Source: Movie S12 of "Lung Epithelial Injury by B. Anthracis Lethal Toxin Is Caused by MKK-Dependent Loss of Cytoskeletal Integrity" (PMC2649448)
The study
The authors treat cultured human lung epithelial cells with Bacillus anthracis lethal toxin (LT: protective antigen plus lethal factor), a protease that cleaves most MAP kinase kinases (MKKs), and examine cell shape, cytoskeleton, migration and barrier function. To test the role of individual MKK pairs, they express mutants that the toxin cannot cut.

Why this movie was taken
It is one of four matched movies (EGFP control or MKK1/2 mutants, each with or without LT). These are SALE cells, an immortalized human lung epithelial line, transduced with non-cleavable MKK1 and MKK2 together with EGFP, starved for 3 h, treated with LT (1 µg/ml of each component) for 24 h, washed, then given medium with growth factors throughout the dish just before imaging. Single panel, greyscale bright-field, 20× objective; no fluorescence is shown. One frame every 30 s for 40 min; the printed clock runs from 00 to 40 (min). Scale bar 20 µm.

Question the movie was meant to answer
How do LT-treated cells carrying non-cleavable MKK1/2 behave after growth factor stimulation, in shape, edge activity and movement?

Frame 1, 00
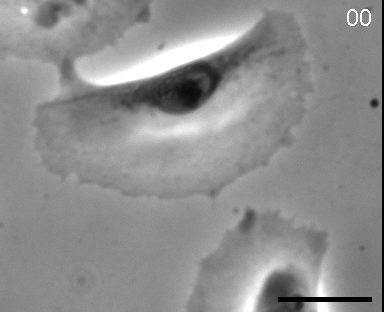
These lung epithelial cells crawl by pushing out a thin lamellipodium of branched, growing actin at the front, anchoring it to the substrate through adhesions, and pulling the cell body along by actomyosin contraction at the rear. Growth factor receptors help drive this cycle, partly through MKK1/2, which activate ERK, a kinase that in other epithelia promotes edge protrusion and adhesion turnover. Lethal factor cuts most MKKs, so 24 h of toxin should silence ERK, p38 and JNK signalling together. Here the non-cleavable MKK1/2 should keep the ERK branch working, and the movie asks whether that branch alone lets growth factors drive shape change and migration.

At the start, the central cell is already strongly polarized. Its nucleus and thick, granular cytoplasm lie against a smooth, concave rear, where the strong halo marks a steep edge probably held taut by contractile actin bundles. Ahead spreads a fan-like lamella about 15–20 µm deep, with a scalloped margin bearing small points and dark, probably thickened or ruffling patches. A short process at one rear corner reaches a neighbouring cell, and a second cell faces its front with a similarly ragged lamella. The shape predicts movement away from the concave side, but one frame cannot show whether the edge is active.

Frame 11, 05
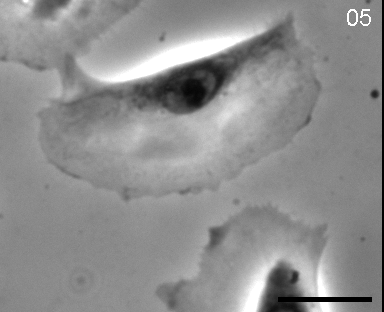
The central cell's edge is active and the cell is crawling. Measured against debris on the dish, which drifts with the stage, its nucleus moves about 2 µm away from the concave rear and the taut edge follows by about 2 µm. Most of the front advances by only about 1 µm. The flank beside the far rear corner pushes out 2–3 µm and becomes smoother, while that corner narrows from a broad lobe to a point as the rear edge straightens. Actin assembly is probably extending the flank while contraction gathers in the corner. Points on the front come and go, and the link to the neighbour still holds.

The facing cell redistributes its activity: its dark, probably ruffled patch shifts along the margin, and after about clock 03 a new lobe extends some 5–6 µm from its side. Toxin treatment has therefore not frozen these cells, but ruffling alone says little about ERK: the matched toxin-treated EGFP cell also throws large ruffling lobes, while its nucleus shifts only about 3 µm in 40 min. Polarized movement of the body is the more telling sign of a working ERK branch.

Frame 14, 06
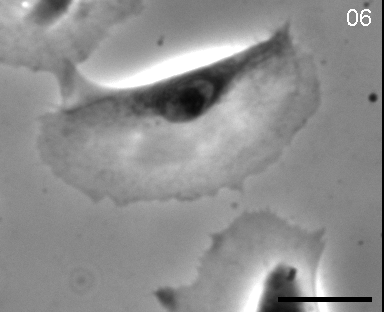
The central cell's body is catching up with its front. Its nucleus moves just over 1 µm forward in a minute and a half, about twice its average speed over the first five minutes, and the taut rear behind it follows by the same amount. The pointed far corner draws in too. Contraction behind the nucleus is the likely driver, though forward pulling by the lamella could contribute.

The front still advances in patches. Its middle barely moves, but two new angular points push out 2–3 µm on either side, suggesting local bursts of actin assembly. Several dark patches along the margin fade, so these ruffles or thickenings are probably short-lived, although slight defocus may contribute.

The facing cell's shoulder patch also fades, while its side lobe becomes narrower and darker. Fading and darkening in the same cell argue against focus alone; the lobe has probably stopped spreading and is folding or thickening. The link to the neighbour persists, so the rear remains tethered there.

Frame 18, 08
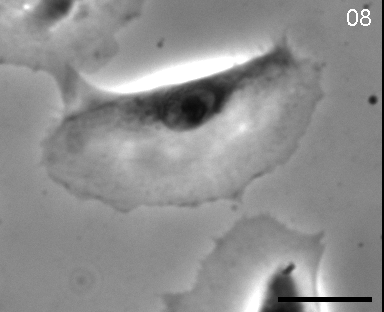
The central cell is now letting go at its rear corners while the rest of it keeps moving forward. The far corner pulls in by roughly 3 µm and blunts, leaving thin threads behind it. These are probably retraction fibres, membrane strands still held by old adhesions as contraction draws the corner in. The shoulder beside the tethered corner also withdraws by several micrometres, and a dark patch forms just inside it, perhaps a fold or ruffle of the withdrawn lamella. The tether to the neighbour still holds.

The body's spurt continues, with the nucleus gaining about 1.3 µm in two minutes. The taut rear swings more than it slides: it moves only about 0.6 µm near the tether but some 2 µm toward the loosening corner. The tether probably acts as a pivot while adhesions yield at the other end. The middle of the front gains about 1 µm, so the rear beside the loosening corner is closing on it.

The facing cell's side lobe fades and pulls back about 2 µm, favouring the earlier reading that its spread had stopped. Meanwhile the neighbour pushes a rounded lobe into the gap behind the central cell, so edge activity is shared among these toxin-treated cells.

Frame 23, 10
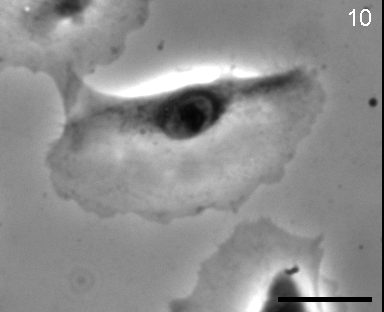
The central cell has now freed its untethered rear corner, and its front speeds up as the rear lets go. The corner retreats about 6 µm after drift, with some 4 µm of that in the first half minute, leaving fine threads behind it. This snap-then-creep suggests that strained adhesions gave way and stored tension recoiled; slower contraction then probably gathered the cytoplasm into the dense cord beside the nucleus. The rear edge there drops, but a strand still pins it just beyond the nucleus, splitting the smooth arc in two.

The nucleus moves about 1.5 µm forward, while much of the front advances 2–3 µm, mostly after the release, and a new rounded lobe appears on the far flank. Lower tension could make protrusion easier, though independent actin bursts would look similar. The intact tether still holds the other corner, whose shoulder withdraws about another 1 µm.

The facing cell's side lobe keeps shrinking, and the gap between the two fronts narrows without visible contact. The neighbour's nucleus and lobe shift into the space behind the central cell.

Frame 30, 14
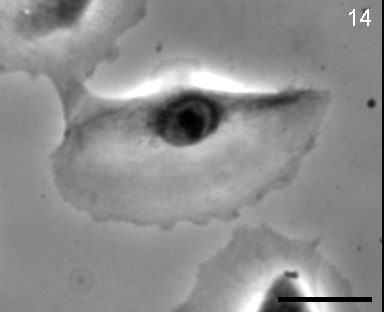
The central cell has finished resetting its rear and is moving as a more balanced fan. The strand that pinned its rear beyond the nucleus is lost by about clock 12. The edge there straightens, and the rear beside the freed corner moves forward another 3–4 µm, leaving thin fibres. Contraction probably keeps drawing in the dense cord once these adhesions yield.

The nucleus and front middle each advance only about 1–2 µm after drift, while the untethered flank pushes out about 3 µm and fills its notches. The release therefore benefits mainly the adjacent flank. The tether holds, and its shoulder withdraws about 1 µm.

Behind the nucleus, the cell extends a rounded veil about 6 µm backward. Its thin rim emerges beyond the halo around clock 11–12, and the halo then dims over it. It lies beyond the former rear, so it is probably a new thin protrusion rather than remnant membrane, suggesting that rear suppression is incomplete.

The facing cell also protrudes where it was smooth and concave: a new lamella spreads about 5 µm from its far side, while its older side lobe changes little and its tip withdraws slightly. Both cells are thus opening new edges away from their established fronts, which remain separate.

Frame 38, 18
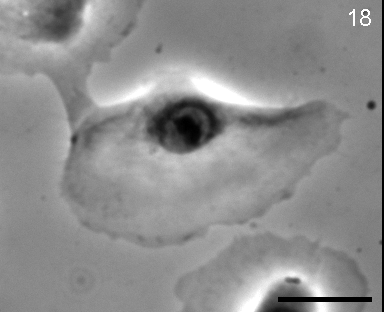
The central cell is spreading again where it had just let go. Its freed corner, drawn in by clock 10, now pushes out about 4 µm as a thin lamella with small points, while the rear beside it still advances nearly 3 µm. The dense cord there thins, so its cytoplasm is probably flattening into the new lamella as tension falls. The opposite flank withdraws 2–3 µm and its dark corner is drawn forward, lengthening the tether. Meanwhile the middle of the front gains 3–4 µm and the nucleus just over 1 µm.

Around clock 15–16 the central and facing cells' margins appear to touch, then part. The facing cell's tip withdraws about 1.5 µm, its spike disappears, and it widens by some 3 µm on both sides. This resembles contact inhibition of locomotion, but the tip was already retreating, so the link is unproven.

The veil behind the nucleus has stopped extending. Its rim creeps forward by 1–2 µm with the body, so it is not yet a competing front.

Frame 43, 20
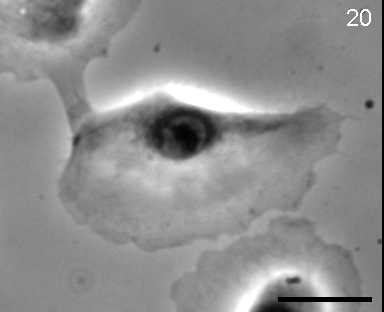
The central cell is clearing its rear again while its front keeps crawling. The veil behind the nucleus narrows to a peak within the first minute and draws in steadily by roughly 4 µm in all, leaving a blunt peak where the taut edge closes over. It withdraws as a sheet, as expected of a thin membrane protrusion, and contraction probably removed it. The nucleus advances about 1.7 µm after drift, more than doubling its speed, and the rear beside it keeps pace.

The strongest protrusion is on the front flank next to the freed corner, which pushes out 3–4 µm as a broad, angular lobe. The middle of the front gains only about 1 µm. The corner stops spreading and carries fine spikes, either filopodia or retraction fibres. The tether holds.

The facing cell also reverses, sending a lobe some 3–4 µm toward this flank while its far side withdraws slightly. The fronts are again almost touching, so their earlier apparent contact caused no lasting repulsion, which weakens the contact-inhibition reading. Actin-driven protrusion remains local and quickly reversible in both toxin-treated cells.

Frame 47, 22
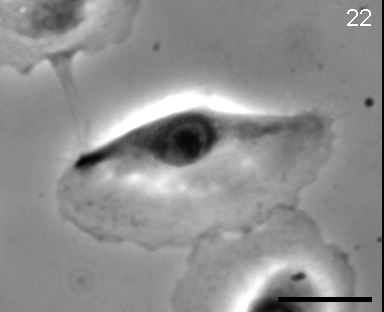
The central cell has now pulled its last anchored corner free, repeating the detachment at the opposite corner. The tether to its neighbour holds for about 1.5 minutes while the peak behind the nucleus flattens and the rear edge tightens. Then, within half a minute, the corner jumps forward by roughly 5 µm and its cytoplasm gathers into a dense cord. Such speed suggests that loaded adhesions failed and stored tension recoiled. The neighbour's side of the link collapses too, leaving narrow strands between the cells, so the connection gives way without disappearing entirely.

The lamella ahead of the corner stays in place, so its own adhesions probably resist the recoil. The nucleus advances about 2 µm, but the middle of the front barely moves. The earlier-freed corner draws in 2–3 µm as the notched flank beside it fills and smooths.

The central and facing cells now meet along much of their margins, with a small gap remaining. The facing cell advances slightly into contact, and neither front has recoiled, further weakening the contact-inhibition reading.

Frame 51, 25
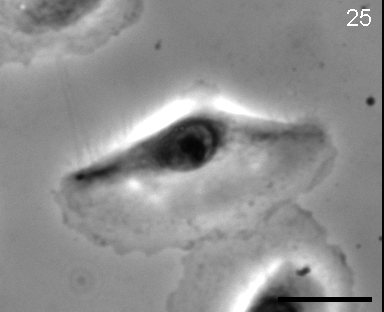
The central cell is turning its sudden detachment into steady crawling. After recoiling in half a minute, its newly freed corner creeps forward only about 2.5–3 µm over the whole interval, leaving several thin retraction fibres. Its dense cord thins, so cytoplasm is probably flowing back as tension falls. The lamella ahead of this corner pushes out 1–2 µm, repeating the release-then-spread seen at the other corner. The nucleus, taut rear and much of the front each advance roughly 1–2 µm after drift, so contraction and protrusion are well matched. The neighbour absorbs its remaining stump, and the link shrinks to faint strands.

The last gap between the central and facing cells closes, and their margins become hard to separate, suggesting slight overlap. Neither recoils; the facing lobe gains about 1 µm, while a thin sheet on the central flank fills much of the adjoining notch. Contact has therefore not stopped nearby protrusion. The halo behind the nucleus splits around a faint patch, perhaps a new veil forming where the last one withdrew.

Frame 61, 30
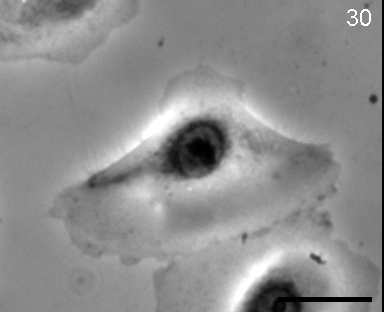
The central cell is relaxing its rear and reopening protrusion there, so its single front-rear axis weakens. The faint patch behind the nucleus proves to be a second veil: it broadens steadily to about 18 µm and extends 2–3 µm further back, while the halo dims and the nucleus rounds up. Falling contractile tension has probably let the steep rear flatten and actin push outward. The rear had stayed clear for only a few minutes after the first veil withdrew.

Forward movement continues but slows. The nucleus advances about 1.7 µm in five minutes, less than half its speed over the previous interval, and both rear corners follow by about 3–5 µm. The dense cord largely disperses at the first-freed corner and thins at the other, where a small lobe spreads sideways.

At the contact, the central margin advances 2–4 µm as the facing lobe pulls back into dark, probably ruffled folds. The facing cell widens about 5 µm on each side. This one-sided withdrawal revives contact inhibition as a possibility for that cell, although mechanical pushing could also explain it. The neighbour extends a smooth point toward the faint remaining strands.

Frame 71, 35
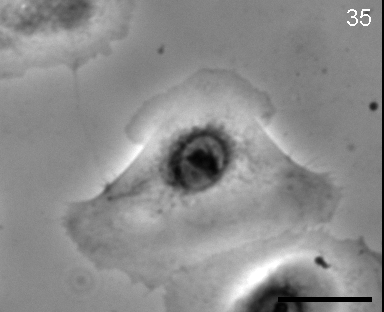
The central cell is converting its former rear into a second lamella, so it now spreads along two opposing fronts. The veil widens steadily from about 18 to 31 µm as its sides creep along the taut edge, but extends backward only about 1 µm after drift. Contractile arcs probably survive in the short concave stretches beside it, where the halo stays bright. Granules disperse around the nucleus and the remaining dense cord thins, consistent with flattening as tension falls.

The original front remains active: beside the contact it advances about 5 µm locally, while the first-freed corner follows by about 4 µm. The other corner loses its sideways lobe and pulls in about 3 µm. The nucleus gains less than 1 µm, so opposing protrusions may be stalling net movement.

The facing cell's dark folds fade within a minute. Its near side withdraws about 2 µm while its far shoulder extends a new point 4–5 µm, compatible with redirection after contact, though mechanical pushing remains possible. The neighbour's strand thickens at its base.

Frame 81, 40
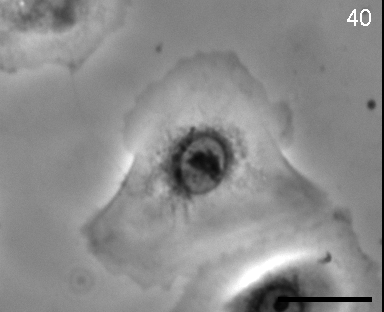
The central cell's former rear becomes a vigorous second front. The veil widens from about 31 to 36 µm, mainly on one side, and extends more than 3 µm backward after drift. Most of that extension comes after clock 37, so actin assembly is probably now outpacing restraint by the shrinking contractile edge.

Both old corners still pull forward, each by some 6–7 µm as it tapers, so the cell narrows there while its rear expands. The last dense cord disappears, and granules form radial streaks around the nucleus, perhaps organelles aligned on microtubules. The nucleus advances only about 1 µm while the original front largely stalls, so polarity is contested but not yet reversed.

The facing cell's near flank withdraws about 3 µm as its shoulder extends some 6 µm to meet the central cell's first-freed corner. Renewed contact weakens simple redirection away from its neighbour. These toxin-treated cells stay motile for all 40 minutes. In the matched movies, the toxin-treated EGFP cell ruffles but its nucleus moves only about 3 µm, so the contrast favours a role for MKK1/2, with one main cell per condition.

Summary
These lung epithelial cells crawl by extending a thin lamella, probably through actin assembly, while actomyosin contraction and adhesion release bring up the rear. At clock 00, the central cell has one broad front and a taut, concave rear. Its front advances in patches while its rear detaches stepwise: one corner lets go between 08 and 10, and the corner tethered to its neighbour jumps free by 22. Dense cytoplasmic cords form at both corners and later disperse, probably as tension falls. The nucleus travels roughly 15–16 µm in 40 minutes, about 0.4 µm/min, but in spurts: 0.7–0.9 µm/min around 05–08 and 18–25, as the rear is cleared or released, and only 0.2 µm/min after 30. A small veil behind the nucleus appears by about 12, withdraws by 20, returns by 25 and becomes a second front by 40, so the cell ends with opposing lamellae and contested polarity. The facing cell repeatedly extends and withdraws lobes, and from about 12 spreads a lamella from its concave far side. From about 22–25 the two cells stay in contact, overlapping slightly, and neither recoils at once.

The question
After growth factor addition, these LT-treated cells carrying non-cleavable MKK1/2 are spread and motile. They keep active, ruffling edges, release their rears, crawl and reshape their polarity. Clocks 00, 08, 18 and 25 show directed crawling; 25 and 40 show the rear becoming a second front. The matched movies show which behaviour matters. The LT-treated EGFP cell still throws large ruffling lobes that wander around its margin, but builds no lasting front and its nucleus moves only about 3 µm in 40 min. The untreated EGFP cell polarizes from a round shape and its nucleus travels about 35 µm; the untreated MKK1/2 cell also polarizes. Edge activity therefore survives the toxin, whereas polarized body movement differs, and here it is present, though slower than in the untreated EGFP cell. This fits preserved MKK1/2 signalling restoring polarity and traction, but rests on one main cell per condition. The central cell is already polarized at 00, no pre-stimulation frames are shown, and ERK activity and transgene expression are not visible, so neither the growth factor response nor the mechanism can be isolated.

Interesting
1. The central cell builds its second front where an earlier veil failed, and its body slows as that front grows. Local loss of contractility may make this site prone to protrusion. Contact inhibition could also contribute, since the lasting front grows opposite the facing cell, but the first veil preceded the apparent touch at 15–16. The event is clear, its cause uncertain. Image myosin and Rac activity in isolated and touching cells.

2. Both rear corners recoil within half a minute, then creep, and their cords later thin. Strained adhesions probably fail before slower contraction and respreading follow. I am fairly confident of the sequence and less sure of the mechanism. Image paxillin with traction forces, then inhibit myosin or calpain.

3. The central and facing cells overlap without immediate recoil, although the facing cell's near side later withdraws. Contact inhibition may be weak or delayed, or the central cell may simply push it. Confidence is low with one pair. Score many collisions across all four conditions, with E-cadherin labelled.

